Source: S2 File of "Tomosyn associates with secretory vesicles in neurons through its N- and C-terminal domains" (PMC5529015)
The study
The authors express fluorescently tagged tomosyn, a cytosolic regulator of vesicle secretion without a membrane anchor, in cultured mouse hippocampal neurons grown on rat glia. They film where it is in living cells and compare full-length protein with versions lacking particular domains.

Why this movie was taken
It belongs to the set testing tomosyn fragments. This one is the "WD40-Tail" construct, which keeps the N-terminal WD40 domains and tail but lacks the C-terminal coiled-coil (SNARE) domain. Green is the EYFP-tagged tomosyn-1 fragment; red is synapsin-mCherry, a synaptic vesicle marker; overlap looks yellow. Both were delivered by lentivirus. Neurons are about 14-15 days in culture, presumably wild type, imaged at room temperature with excitatory transmission blocked. Single two-colour panel; the two colours were taken one after the other. The caption says 60 frames at 1 per second, but the file has 98 frames, so the timing per file frame is unsure. No clock or scale bar is visible.

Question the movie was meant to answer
How is the truncated tomosyn distributed in neurites relative to the synapsin marker, and how do the two signals behave over time?

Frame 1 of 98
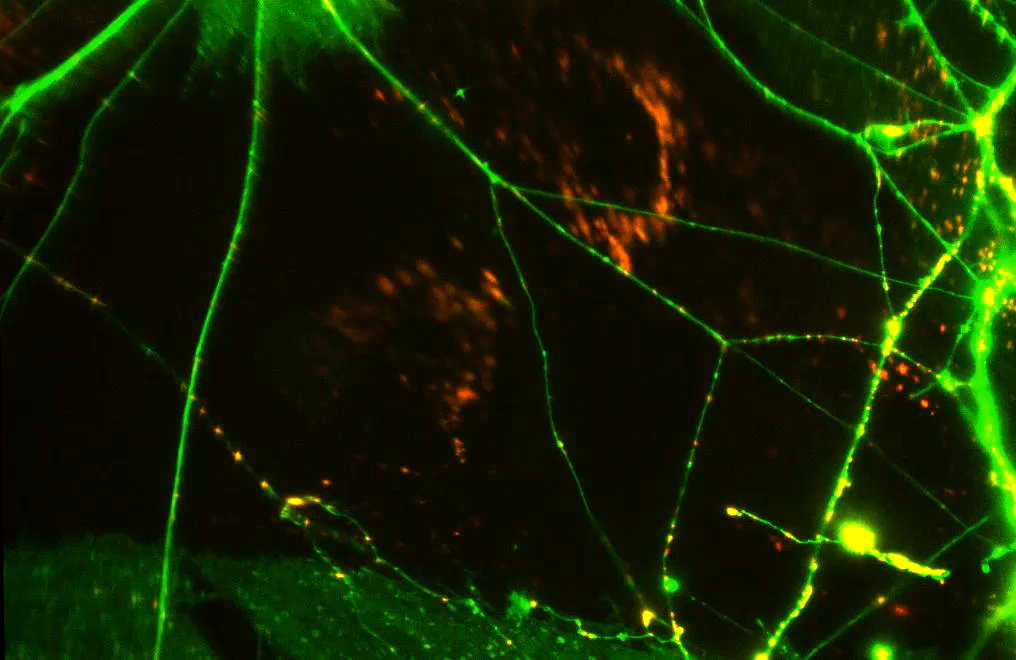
These are cultured hippocampal neurons on a glial layer, their axons strung with presynaptic boutons where vesicles dock and fuse. Full-length tomosyn restrains this fusion. Its C-terminal SNARE-like coil was long thought to bind syntaxin and SNAP-25 in synaptobrevin's place; more recent force measurements instead have tomosyn binding assembly complexes that already contain synaptobrevin and keeping SNAP-25 out (PMC10965968). Its WD40 domains are needed too. WD40-Tail lacks the coil, so the test is whether the remaining protein still gathers at synapsin-marked vesicle clusters, or travels with them, without SNARE pairing.

At the start, the fragment fills neurites almost continuously, from the thick, probably dendritic, processes to thin axon-like branches, as expected for a largely soluble protein. It is also enriched in beads along thin processes, many of them coinciding with synapsin. These are probably boutons or vesicle packets in transit, so some recruitment may survive loss of the coil. However, a swelling holds more cytosol and would brighten even with a freely diffusing protein: one round swelling beside the branch below the lower junction is rich in fragment but has little synapsin. Overlap in the brightest processes and the large round swelling is hard to judge because the signal is saturated there.

A flat, probably glial cell also contains diffuse fragment, suggesting that the virus infected glia. Granules arcing around dark, nucleus-sized areas in the synapsin channel are probably glial lysosomes or autofluorescence rather than synapses. They also show weakly in the fragment channel, so a faint fragment signal at a bright synapsin spot need not be tomosyn. One frame cannot separate stationary boutons from moving packets.

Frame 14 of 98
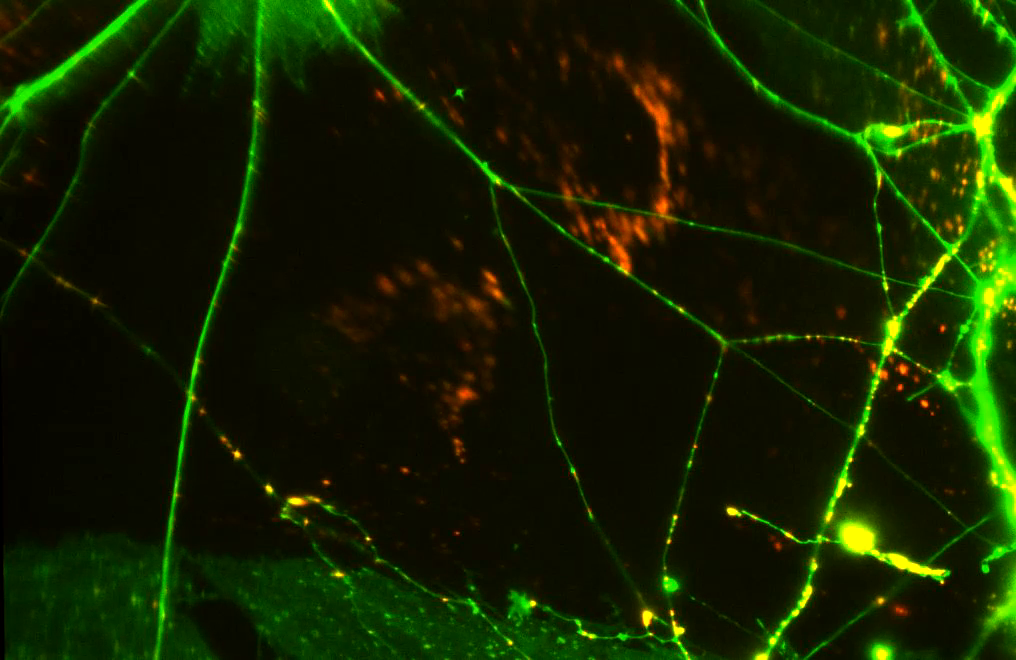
Vesicle packets are already travelling in opposite directions along the same thin axon while most clusters hold their places, as expected when anchored boutons coexist with traffic between them. On the long thin branch running down from the upper junction, a packet carrying both signals comes in from the far end and runs steadily toward the junction, covering about a fifth of the branch. Meanwhile a doubly labelled bead pulls away from a fragment-rich bead, which stays put, and advances away from the junction, so the two packets are approaching each other. On the branch below the lower junction, small doubly labelled beads shift toward that junction. On the beaded axon to the left, one synapsin-bright bead closes on its neighbour, and another nears the bright cluster where the axon loops. The brightest beads and the large swelling barely move.

The paired movement on the long branch suggests that WD40-Tail can travel with synapsin-bearing packets without the SNARE coil. In both directions the synapsin image lies slightly ahead of the fragment image, as expected when the fragment is photographed first, so the mismatch is a matter of timing. Motors on microtubules probably carry the long runs, and the WD40 region might bind a vesicle protein such as synaptotagmin. A migrating cytosol-filled swelling remains possible, because the fragment still fills the axon between beads. The perinuclear granules stay put, fitting a glial rather than an axonal source.

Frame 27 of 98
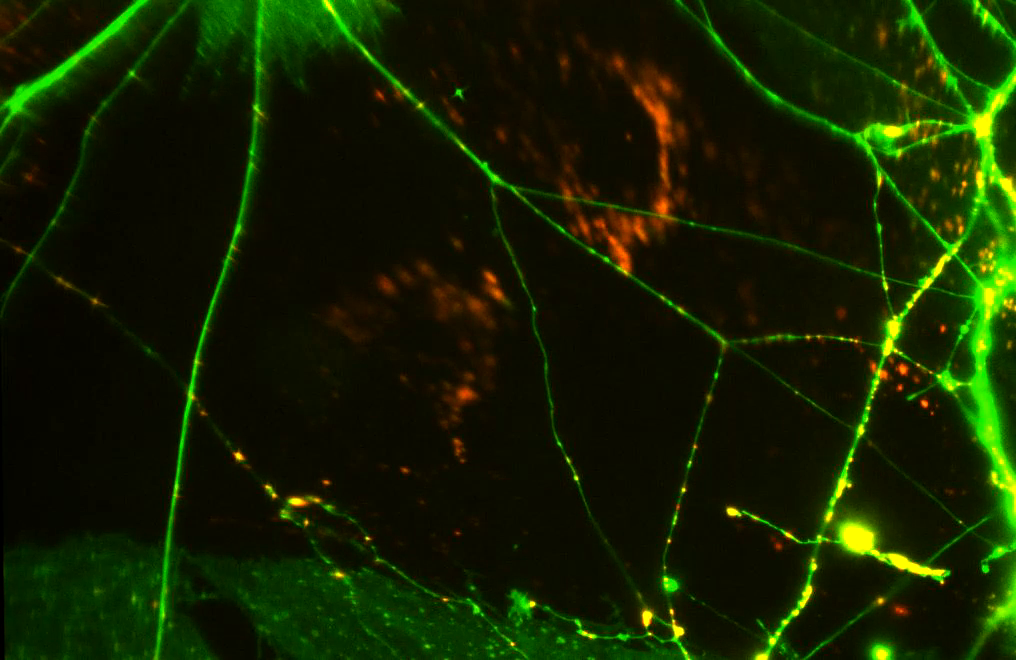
Vesicle packets now meet, pass and divide along the thin axons, while the larger clusters remain anchored. On the long thin branch, the packet running toward the upper junction reaches the outward-moving, doubly labelled bead, which has stopped; a packet then leaves on the junction side and pauses a short way beyond. It probably ran through the bead, though the two may have exchanged material while unresolved.

On the beaded axon to the left, the bead that was closing on its neighbour can no longer be resolved from it, leaving one bright spot where there were two. The next bead divides: one part stays as an anchored spot and the other moves on toward the cluster at the axon loop. Both events fit bouton-like clusters that capture and release small groups of vesicles, though packets closer than the resolution limit could also look joined and then separate. On the branch below the lower junction, the doubly labelled beads continue toward that junction.

The fragment stays with synapsin in the packet on the long branch through the meeting, consistent with WD40-Tail associating with vesicle packets without its coil. The persistent fill between beads shows a large axonal pool outside those packets, so shared cytosolic volume remains a possible explanation.

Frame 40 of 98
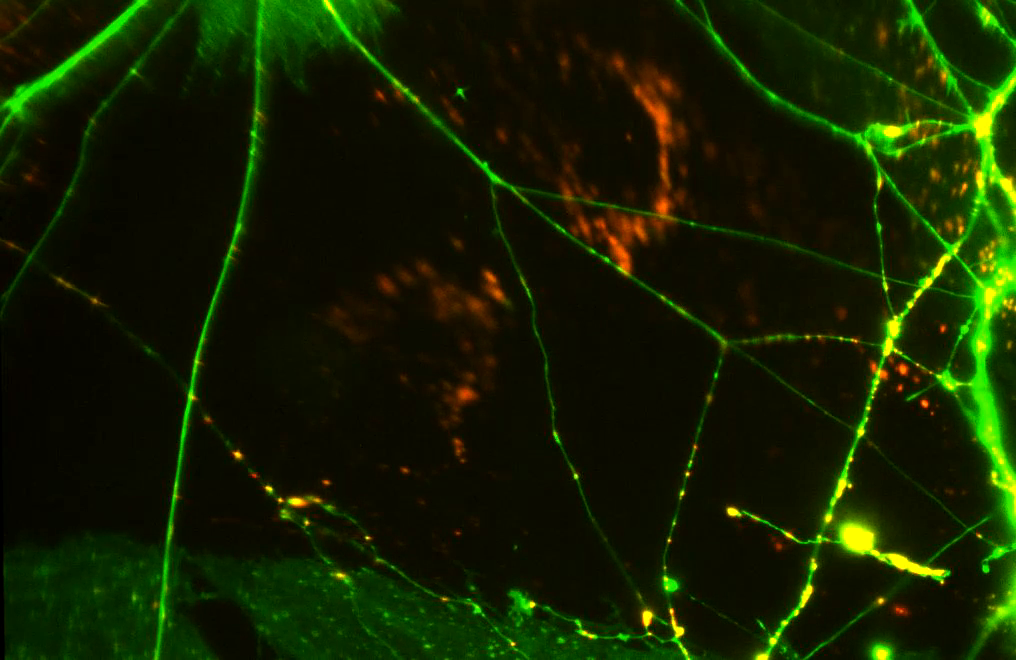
Vesicle packets leave their stops and run on, so the anchored clusters act as waystations as well as stores. On the beaded axon to the left, a small synapsin-rich punctum emerges from the far side of the spot left by the two meeting beads and runs toward the next bead; a fainter one has already made the same trip. The spot itself remains bright, so it probably releases part of what it holds, or the arriving bead paused there and passed through. Another small bead nearer the thick neurite moves toward the spot.

The punctum looks poor in fragment, partly because it moves between the two exposures. Its fragment signal relative to synapsin is also no higher than in the glial granules, so this axon says little about whether WD40-Tail is carried.

The long thin branch says more: there the paused packet sets off again toward the upper junction, with clear fragment signal, and passes the fragment-rich bead, while the doubly labelled bead it met keeps its place. On the very thin axon that crosses beneath the thick beaded process, a bright packet with both signals leaves the thick neurite and starts back toward the crossing. Larger clusters and the axonal fill persist, so this exchange produces no visible overall redistribution.

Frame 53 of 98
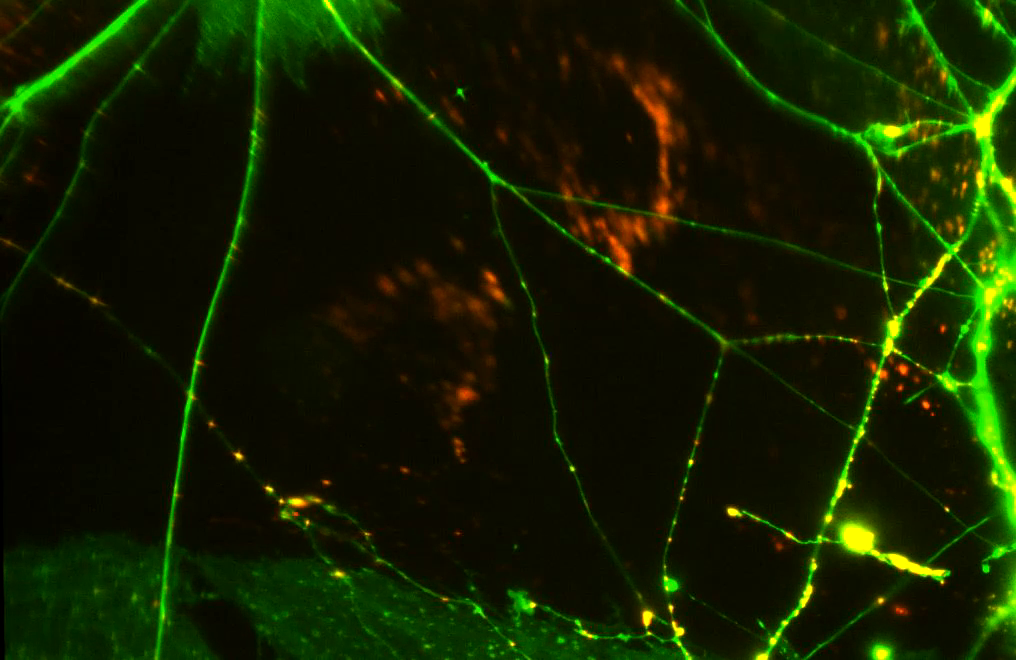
Vesicle packets keep moving in both directions along thin axons, some in long runs and some in short slips. On the beaded axon to the left, the small synapsin-rich punctum runs past the next bead and the bead beside the loop cluster, and by the end of the interval it has emerged beyond them in the loop. It travels past several clusters without being held there for long, so capture at a cluster is optional.

On the long thin branch, the packet with both signals continues toward the upper junction. The lower doubly labelled bead slips back a little the same way, its fragment-rich neighbour barely moves, and a dim packet leaves the lower bead in the opposite direction. Opposing kinesin and dynein could produce this two-way traffic, but recycling vesicles can also move in short, actin-dependent bouts without a preferred direction (PMC7578807), which may fit the small slips better.

On the axon between the two junctions, the bead nearer the lower junction moves back to join its neighbour, so one stronger spot carrying both signals now stands out there. On the very thin axon, the bright packet keeps running toward the crossing. WD40-Tail and synapsin remain together in these mobile spots, supporting association without the coil, but the fragment still fills the axon between them. The large clusters stay anchored.

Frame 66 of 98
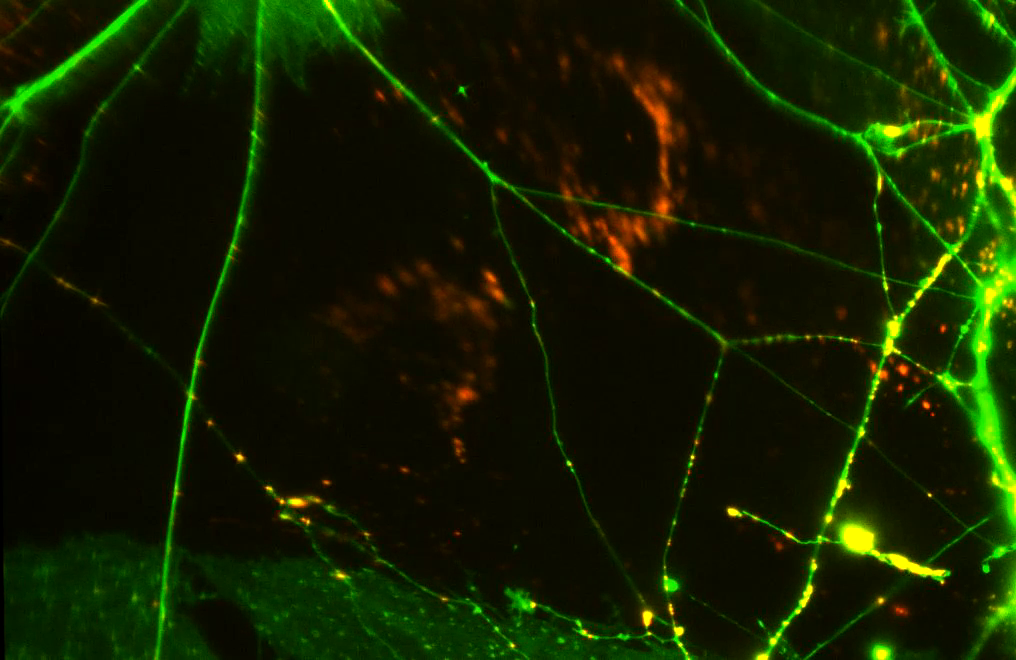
Vesicle packets slow, stop and overtake one another independently, so each seems to be governed locally rather than by flow of the axon as a whole. On the very thin axon that runs from the lower junction and crosses beneath the thick beaded process, the bright spot beyond the crossing has been moving back toward it and now slows to a crawl. Its synapsin and fragment images, offset while it ran, now coincide.

On the long thin branch, the packet with both signals keeps running toward the upper junction. The lower doubly labelled bead slips farther the same way, while its fragment-rich neighbour leaves its place and comes out to meet it; afterwards a small fragment-rich spot lies just beyond the lower bead. The joined spot between the two junctions persists and drifts slightly toward the upper junction.

On the left axon, the punctum that passed the loop cluster now rests beside the next bead, while the meeting spot and the large clusters hold their positions. Beads on the branch below the lower junction creep toward it. Such stop-and-go moves fit active transport with brief capture at boutons. WD40-Tail still overlaps synapsin in many beads without its coil, but also fills the axon between them, so vesicle association and a shared soluble pool probably coexist.

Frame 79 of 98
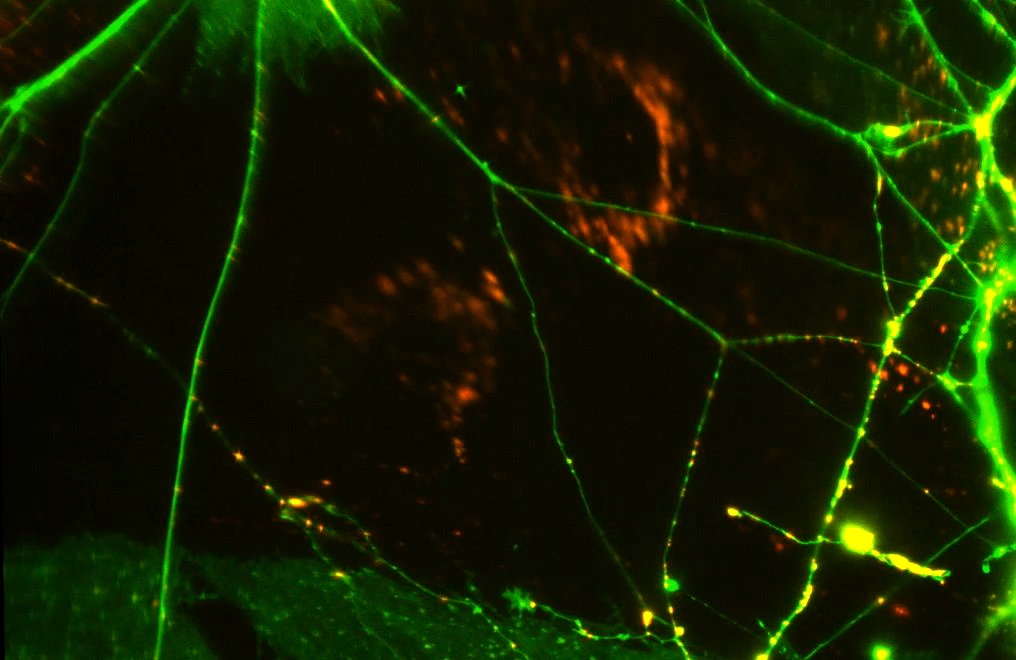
Vesicle packets continue to shift between anchored boutons, and a thin protrusion grows and swings. On the long thin branch, the packet with both signals carries on toward the upper junction and is now most of the way there, while the lower bead and the small spot beside it rest. On the very thin axon, the bright packet is almost stationary. Pausing and running packets thus coexist, and do so even on one axon, so pauses are probably local captures or releases from the track.

On the branch below the lower junction, the leading doubly labelled bead closes on a stationary synapsin-rich spot nearer the junction. On the left axon, the small bead nearer the thick neurite moves closer to the meeting spot, the bead beside the loop cluster is still separate from it, and the punctum resting beyond the loop moves on past the next bead. A faint packet travels the other way, back toward the meeting spot.

Beside the thick neurite, a fine, filopodium-like process lengthens by about a fifth as its free tip swings away from its earlier line, probably through actin polymerization. It contains fragment but little visible synapsin, showing that WD40-Tail also enters compartments without a vesicle cluster.

Together, these signals still favour a soluble pool alongside vesicle-associated fragment; co-movement does not prove direct binding.

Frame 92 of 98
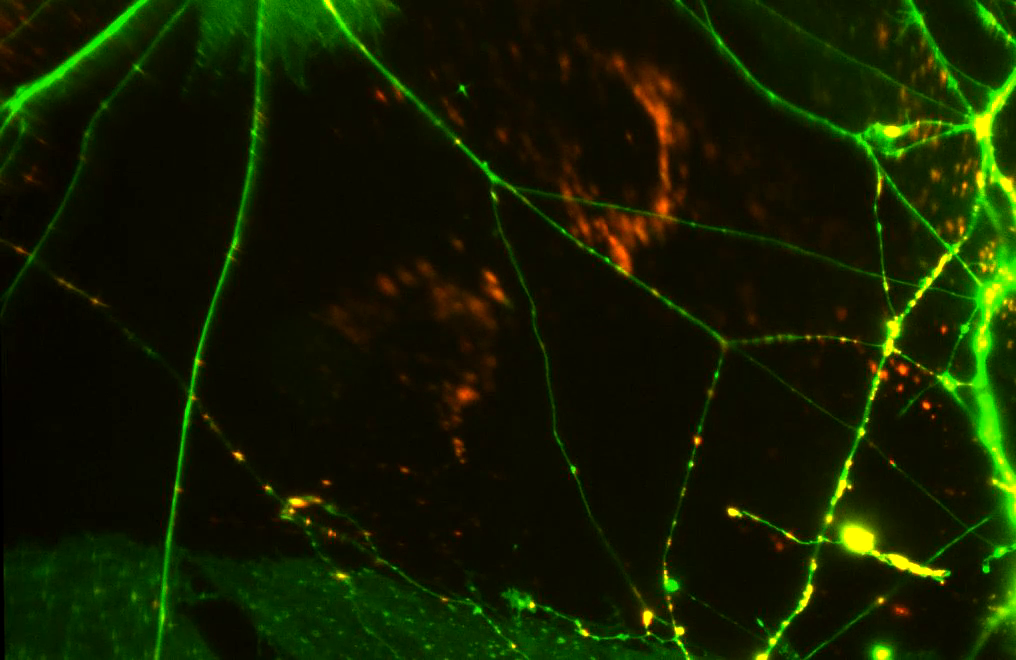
Vesicle packets alternate between pausing and directed runs, and two journeys end in capture. On the very thin axon beneath the thick beaded process, the spot beyond the crossing first barely moves, then travels steadily back toward the crossing. This start after a pause, and its sustained direction, fit motor-driven transport better than diffusion, though its polarity is unknown. In motion its synapsin runs slightly ahead of its fragment because the colours were taken in turn; its total fragment signal relative to synapsin is the same as at rest, so the packet keeps its WD40-Tail.

On the long thin branch, the packet that has been running toward the upper junction arrives and stops there. The lower bead now moves away from the junction, reversing its earlier slip. On the branch below the lower junction, the doubly labelled bead runs into the stationary synapsin-rich spot, which brightens in both signals and then stays put, followed by a second small packet. This is the clearest sign here of packets being captured together, though the spot is now too near saturation to compare its two signals.

On the left axon, the bead beside the loop cluster slips past it into the loop, and the small bead nearer the thick neurite turns back. The large clusters remain anchored and the fragment still fills the axons, so WD40-Tail keeps both a soluble pool and an association, direct or indirect, with mobile synapsin packets.

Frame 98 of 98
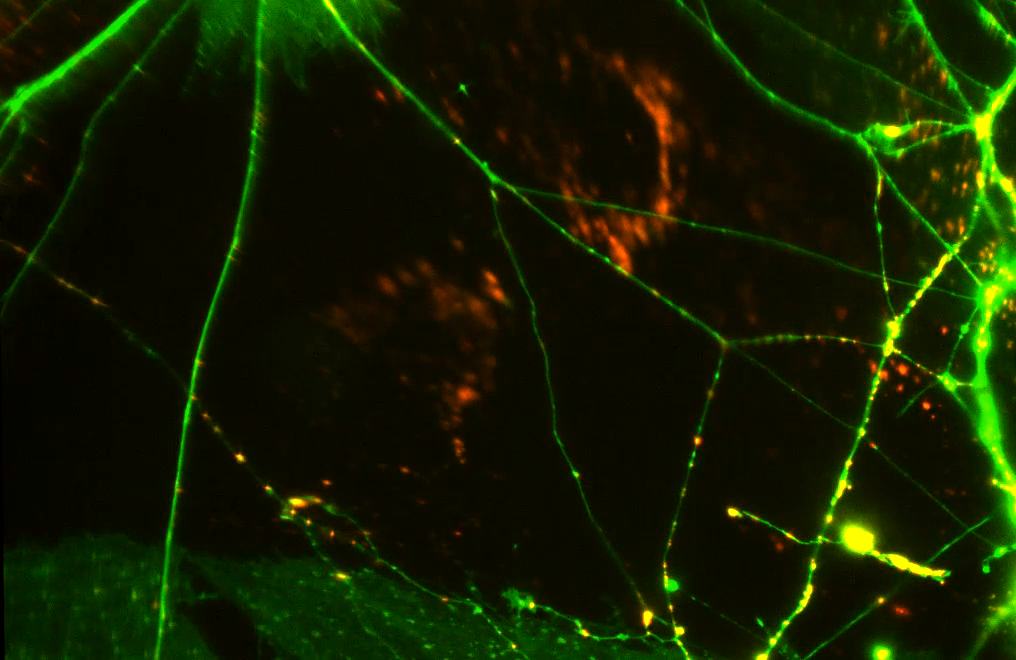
The packet on the very thin axon continues its directed run: it moves steadily back toward the crossing with the thick beaded process, without a clear pause or reversal, and ends just short of it at a faint synapsin spot that was already there. Its fragment image trails its synapsin image by the small gap expected from sequential exposures, so both are still aboard. Such persistence favours a motor on a long track, probably a microtubule, over diffusion. Whether it will be captured at the faint spot or continue past the crossing is not seen.

The lower bead on the long thin branch creeps farther from the upper junction, extending its latest reversal, while the packet that arrived at that junction stays there. On the branch below the lower junction, the brightened spot holds its place, consistent with capture, and the large clusters remain anchored.

Overall, WD40-Tail fills the axons yet remains enriched at many stationary and some mobile synapsin spots. The SNARE coil therefore seems dispensable for this shared localization, at least in part; in neurons lacking endogenous tomosyn, a version without the SNARE motif also reaches synapses, though at lower levels (PMC10965968). Because endogenous tomosyn is presumably present here and swellings hold extra cytosol, direct vesicle binding by the WD40 region remains unproven.

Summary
Axons hold synaptic vesicles in clusters at boutons and exchange small packets between them. Tomosyn normally restrains vesicle fusion. WD40-Tail, lacking the SNARE coil, fills neurites throughout and is also bright at many synapsin spots. The file's 98 frames hold only about 60 distinct images, so each file frame is roughly 0.6 s if the caption's 1 per second is right.

Larger clusters stay anchored from frame 1 to 98, while small packets move both ways. On the long thin branch, a packet with both signals runs almost the whole length to the upper junction (frames 1–90), pausing once near frame 27–34; a doubly labelled bead there moves out by 20, slips back by 66, then moves out again after 88. On the very thin axon, a packet leaves the thick neurite near frame 30, slows from about 58, and runs again from 82 to just short of the crossing. On the left axon, two beads join by frame 27 and a punctum leaves at 36, passing the loop cluster by 53. Below the lower junction, a bead merges with a stationary spot near 82. Overall distribution barely changes.

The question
Largely answered for distribution. WD40-Tail is a continuous neurite fill plus bright spots, many coinciding with synapsin. Packets on the long and very thin axons carry both signals through runs and pauses, and on the very thin axon their ratio does not change between rest and motion. Thus the coil is not essential for shared localization or movement. The study's full-length movie also shows synapsin packets carrying tomosyn both ways, so losing the coil does not abolish this behaviour; different cells and display settings prevent a comparison of strength. Mobile packets in the coil-only movie also show some signal, but close to the level seen in glial granules, so that could be spill-over. In neurons lacking endogenous tomosyn, a version without the SNARE motif still reaches synapses, at lower levels (PMC10965968). Still, swellings hold extra cytosol, the brightest structures are saturated, and endogenous tomosyn is presumably present here, so binding is not shown.

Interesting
1. Long, one-way runs (long branch, frames 1–90; very thin axon, 82–98) coexist with short reversals (long-branch bead, 20–98). Microtubule motors could drive the runs; recycling vesicles can also move in short actin-dependent bouts without preferred direction (PMC7578807). The movements are clear; the mechanisms are a guess. Kymographs with separate microtubule and actin inhibitors would test it.

2. Moving spots look synapsin-rich at the front, but synapsin leads whichever way the packet moves, so this is exposure timing rather than loss of fragment (confidence high). Packets differ more between axons than along a run: fragment is strong on the long branch and weak on the left axon, where it is no higher than in glial granules. Different expression, or different packet types, could explain this (confidence low). Simultaneous imaging with a soluble volume marker, plus FRAP at boutons, would test it.

3. A fine process beside the thick neurite lengthens by about half from frame 1 to 98, fastest between 66 and 79, and swings as it grows. It carries fragment but little visible synapsin. It could be a filopodium exploring for contacts. Growth is fairly certain; its identity and any tomosyn effect are not. An actin reporter, actin inhibition and EYFP-only neurons would test these ideas.

